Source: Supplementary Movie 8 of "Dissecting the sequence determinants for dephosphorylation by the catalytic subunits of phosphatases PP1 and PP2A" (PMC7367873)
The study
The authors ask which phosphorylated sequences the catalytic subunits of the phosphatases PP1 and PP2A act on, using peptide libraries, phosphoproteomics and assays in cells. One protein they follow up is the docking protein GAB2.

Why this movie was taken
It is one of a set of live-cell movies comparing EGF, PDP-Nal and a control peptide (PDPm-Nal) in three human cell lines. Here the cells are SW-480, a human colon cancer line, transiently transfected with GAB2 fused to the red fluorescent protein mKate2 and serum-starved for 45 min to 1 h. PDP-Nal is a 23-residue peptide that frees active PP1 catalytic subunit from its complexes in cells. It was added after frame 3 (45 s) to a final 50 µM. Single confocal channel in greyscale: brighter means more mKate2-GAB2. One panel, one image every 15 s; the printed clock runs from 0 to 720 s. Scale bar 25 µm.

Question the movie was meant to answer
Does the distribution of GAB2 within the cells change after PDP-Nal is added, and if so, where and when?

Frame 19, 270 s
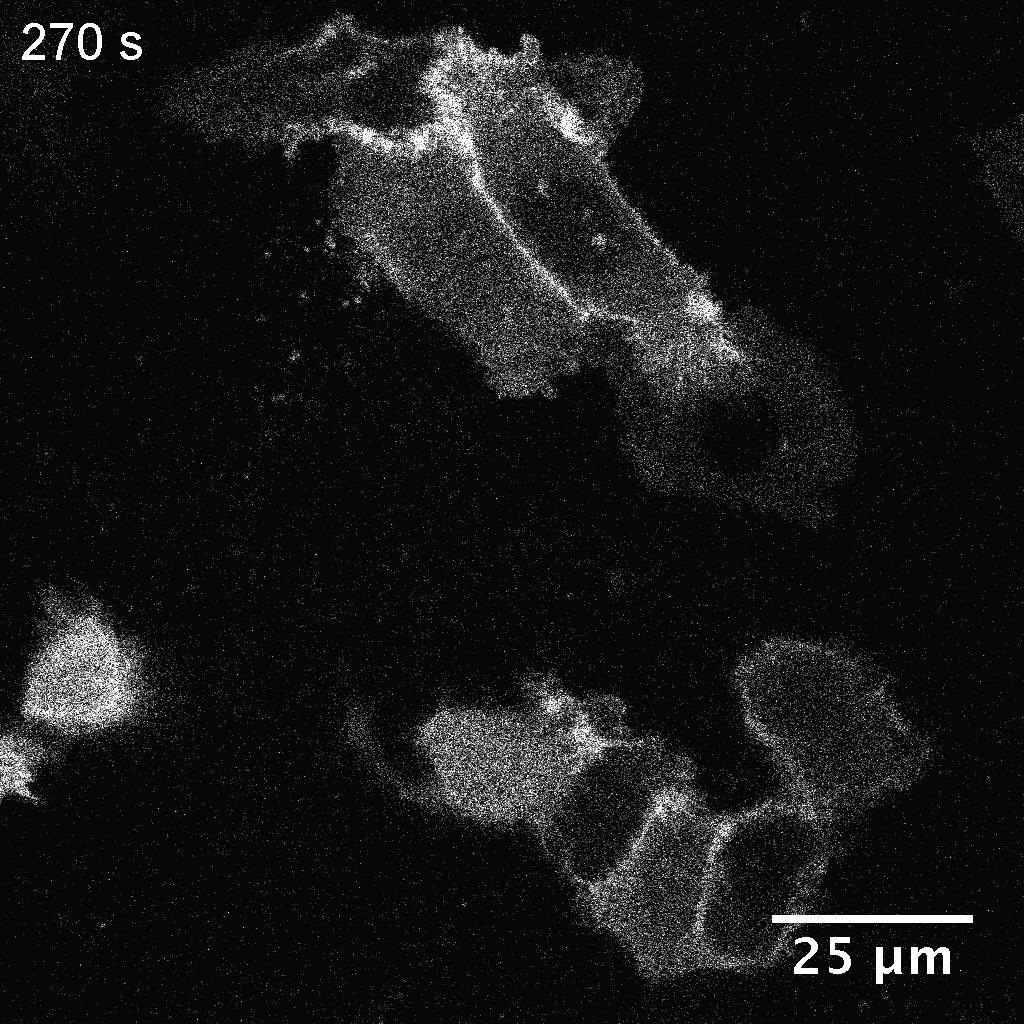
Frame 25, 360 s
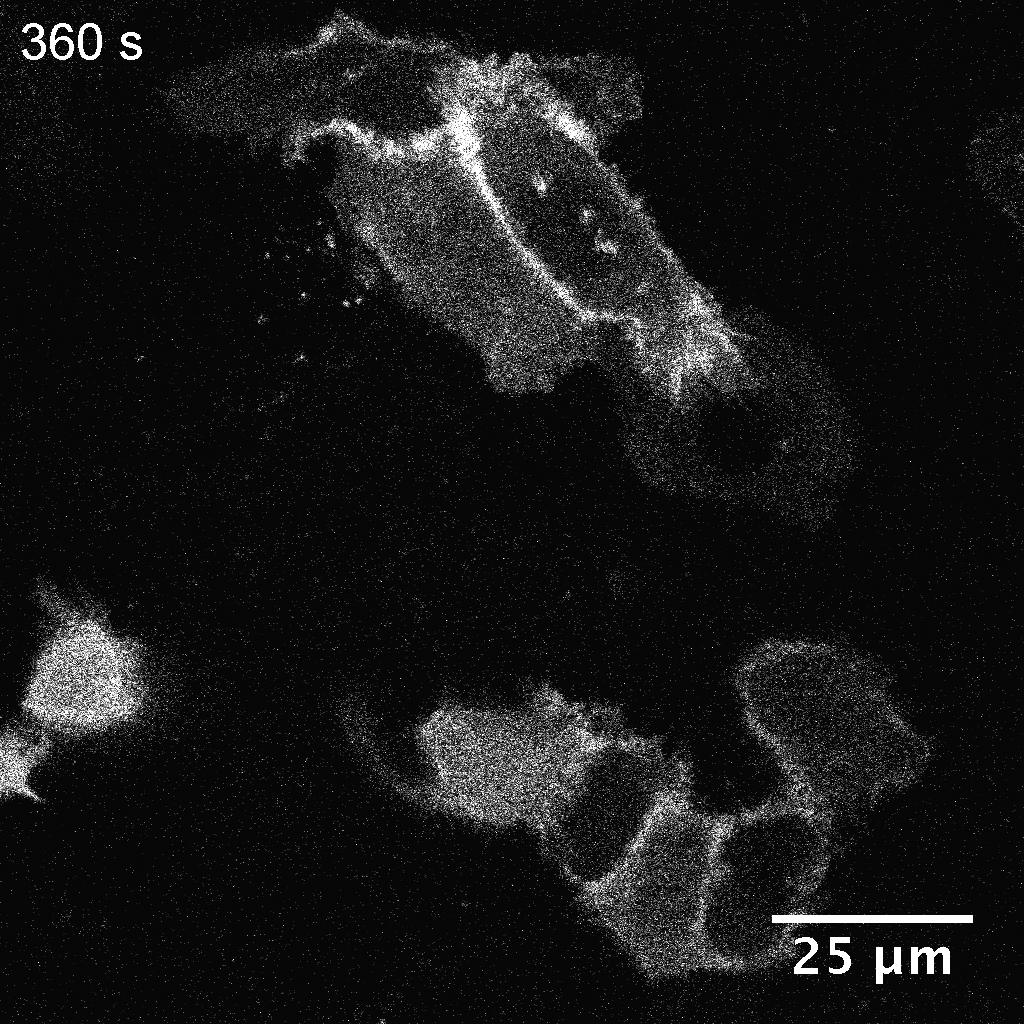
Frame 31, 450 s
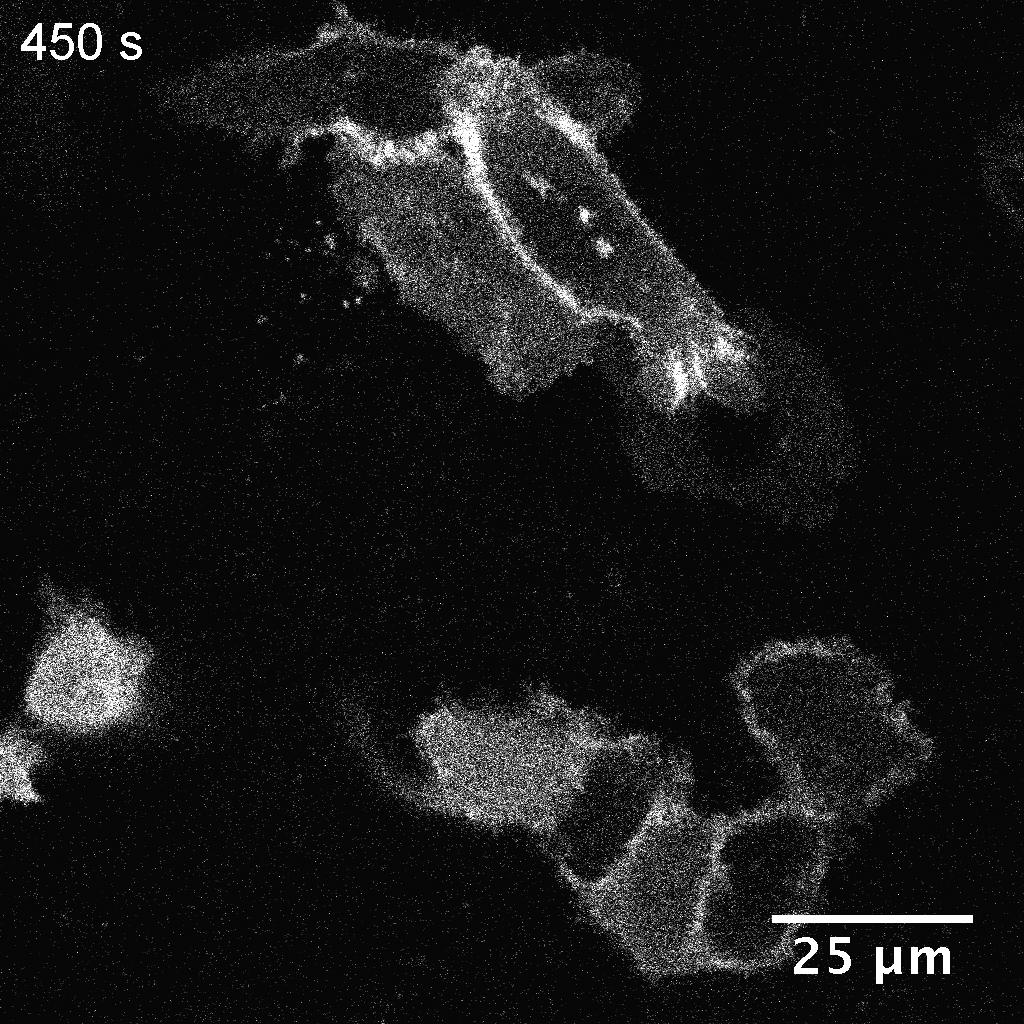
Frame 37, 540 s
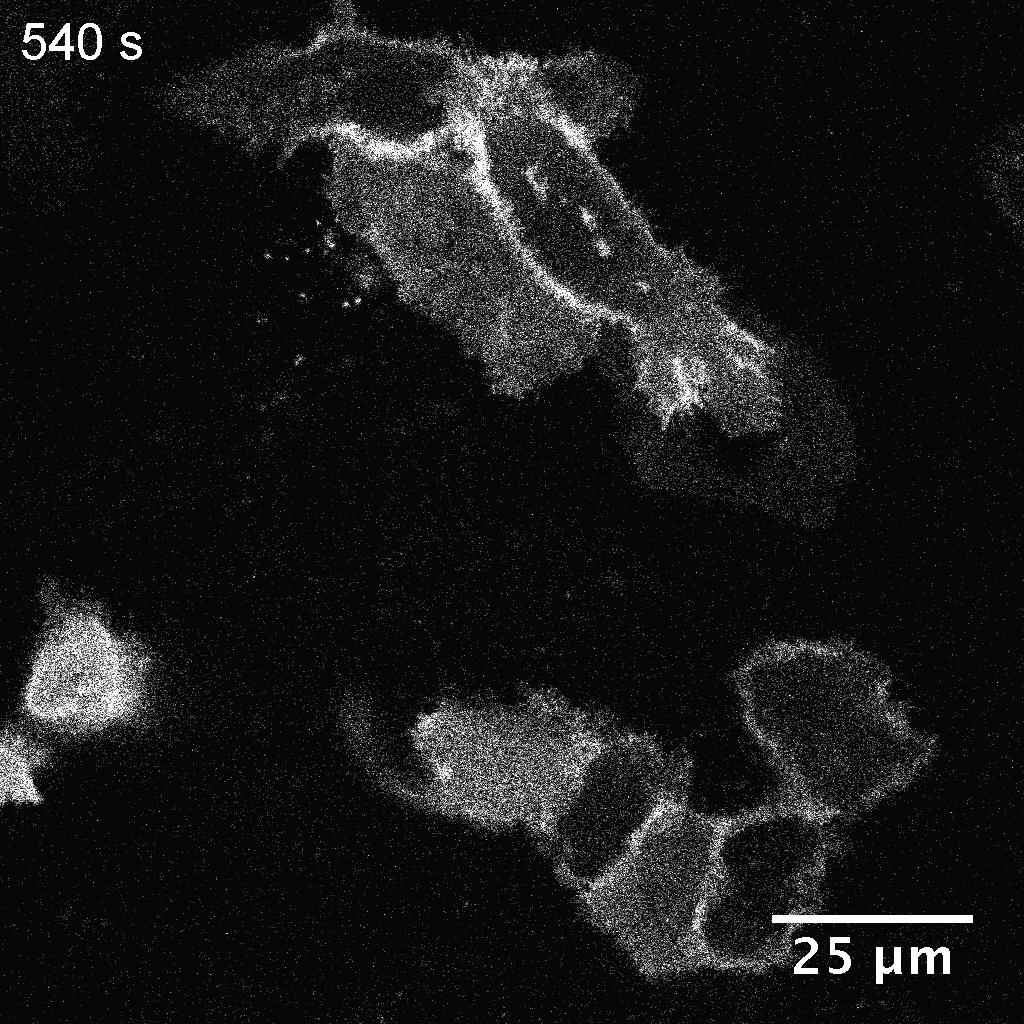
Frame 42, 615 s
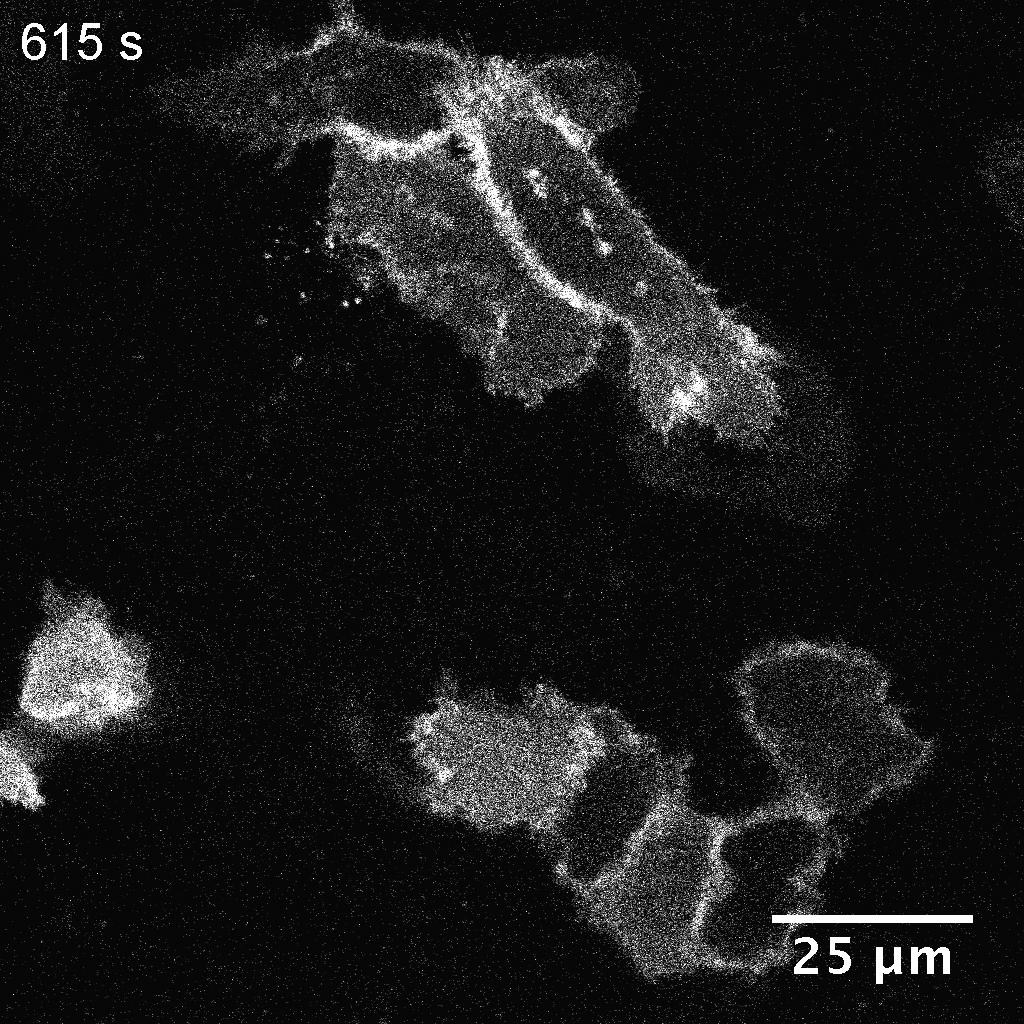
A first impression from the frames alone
Near-stationary row of GAB2-rich foci intensifies after the peptide. Seen: faint spots present before the peptide strengthen from about frames 19-25, form a row along the cell axis, and stay nearly in place for minutes; the upper one becomes elongated and branched-looking, and another appears toward the far end by frame 37. Similar small spots appear late in the leftmost cell. Inference: fixed positions and changing shape suggest recruitment to pre-existing membrane folds or invaginations rather than travelling endosomes. Such folds could report the same membrane recruitment at a site away from contact overlap. Static assemblies or condensates are alternatives.

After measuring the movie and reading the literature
GAB2 spots brighten in one peptide-treated cell
In one colon cancer cell, four GAB2 spots over and beside the nucleus, three of them faintly visible beforehand, together became about three times brighter in the minutes after a PP1-freeing peptide was added; they may be folds of the cell surface gaining GAB2, but neither that identity nor the peptide as cause could be tested with the one colour recorded.

The decisive tests cannot be run here: there is no membrane marker, no z-stack, and no control-peptide SW-480 cell that starts with such foci. What follows is one cell with four foci.

Seen. Three faint GAB2-rich foci over or at the edge of the nucleus are present before the peptide; a fourth, off the nucleus, becomes detectable around frame 26. All four brighten. In fixed apertures their summed excess is 77 before, dips to 45, and is 225 by frames 26-35 and at the end. The foci gain 16 to 68 units from the dip, against at most 10 in 1,132 overlapping sham apertures; a sham beside the bright cell edge did rise more, so the weakest focus is firm only late. After frame 26 they stay within 0.4-0.8 um, but earlier one moved 1.4 um and returned, so 'near-stationary' is only partly right. The upper focus lengthens from 2.0 to 4.7 um.

Focus. The nucleus is darkest relative to cytoplasm at frame 14, when foci are weak, and less dark later; the two correlate at 0.78. Focal plane or cell height therefore changed. At equal nuclear contrast the foci are still about threefold brighter later (74 versus 224; also 46 versus 173), so a focus change alone is unlikely, though the proxy is rough.

Identity. For surface folds gaining GAB2: pre-existing sites, irregular linear arrangement, constant cytosol, and the same half-rise frame (22) as the long contact. Against: the contact shares the dip and partly saturates; its integrated signal half-rises at frame 24 and the left contact at 15; one focus fades while the contact keeps rising; and growth of one focus and appearance of another point to changing folds. I favour recruitment to folds at about 50%; more membrane in focus, assemblies and nuclear pockets remain open.

Other movies. The same row appears in 0 of 5. An EGF-treated SW-480 cell has a line of spots whose peak rises but whose local excess does not. SW-480 control-peptide cells have no interior foci at all, and are dimmer; Caco-2 control cells do have bright foci, so foci are not peptide-specific. Peptide causation is untested.

Paper. It reports GAB2 membrane recruitment and prints this field at 0 and 12 min in Supplementary Fig. 8b, plotting edge enrichment; the text does not mention foci. Gab2 binding to PIP3 and to phagocytic cups is known. This is best taken as an unremarked local view, in one cell, of an already reported effect.

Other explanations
1) Focal shift and/or new folding only, no extra GAB2 per membrane area (25%). For: r = 0.78 with the nuclear-shadow ratio; cell outline and lamellae remodel; A lengthens, D appears. Against: threefold or more gain at matched ratio; steady debris; foci stay level (about 225) while the ratio goes on from 0.38 to 0.48. Proxy imperfect, so not excluded.
2) GAB2 assemblies or condensates, or clustered static endosomes (16%). For: compact and bright; D is small (0.9-2.6 um2); C moved early; granule formation by a related adaptor is known. Against: A-C are 3-6 um2, irregular and in a line; HeLa PDP puncta look different, smaller and changing.
3) Nuclear-envelope invagination or intranuclear body (9%). For: B and C lie over the nucleus; a Caco-2 PDP cell has an intranuclear spot from frame 1 whose peak rises from 71 to about 84-113 as cytosol falls from 56 to 29. Against: D is outside the nucleus; peak-window cores of A-C reach 150-230 against cytosol of about 60, so a cytosol-filled pocket alone cannot explain them.

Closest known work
Nearest: PMC7367873 (the source, passages opened): same field, same peptide, membrane recruitment of GAB2. Left as new: only that a few interior foci in one cell brighten as well. PMC3246295 (passages opened): Gab2's PH domain binds PIP3 and takes it to phagocytic cups, which are membrane folds; no PP1 peptide. PMC3640961 (passages opened): S210/T391 bind 14-3-3 and restrain Gab2 signalling; no such imaging in the passages seen. PMC8086153 (passages opened): EGF makes the adaptor GAREM2 form granules in COS-7 cells; a different protein and stimulus. PMC10882499 (passages opened): PDP-Nal disrupts specific PP1 holoenzymes; no GAB2 match in what was returned. PMC9243388 (not opened, listing only): nuclear-envelope invaginations. The primary Gab2/14-3-3 paper (source's reference 43) was not found in my searches.

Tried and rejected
Peak-seeking windows pick up noise before spots appear; replaced by fixed apertures with shams. Two hand-placed shams near the cell's bright edge were contaminated by it, one reaching 35. Fixed debris mask rose stepwise (about 45 to 66-72) while its brightest-pixel level stayed flat; read as a small lateral shift, but a small focus change is not excluded. EGF line of spots: peak 149, 121, then about 187-206, but excess over surroundings 26, 20, 29, so no real repeat. Blob counts in frames 1-4, 13-16, 29-32, 45-48: main 19, 27, 27, 34 (includes contact and fold fragments); SW-480 EGF 5, 3, 6, 6; SW-480 PDPm 0 throughout; Caco-2 PDP 3, 3, 4, 15; Caco-2 PDPm 6, 7, 5, 5; HeLa PDP 12, 29, 63, 96, largely reticular signal in dim cells, so not a repeat. The main-movie count alone does not prove new foci.

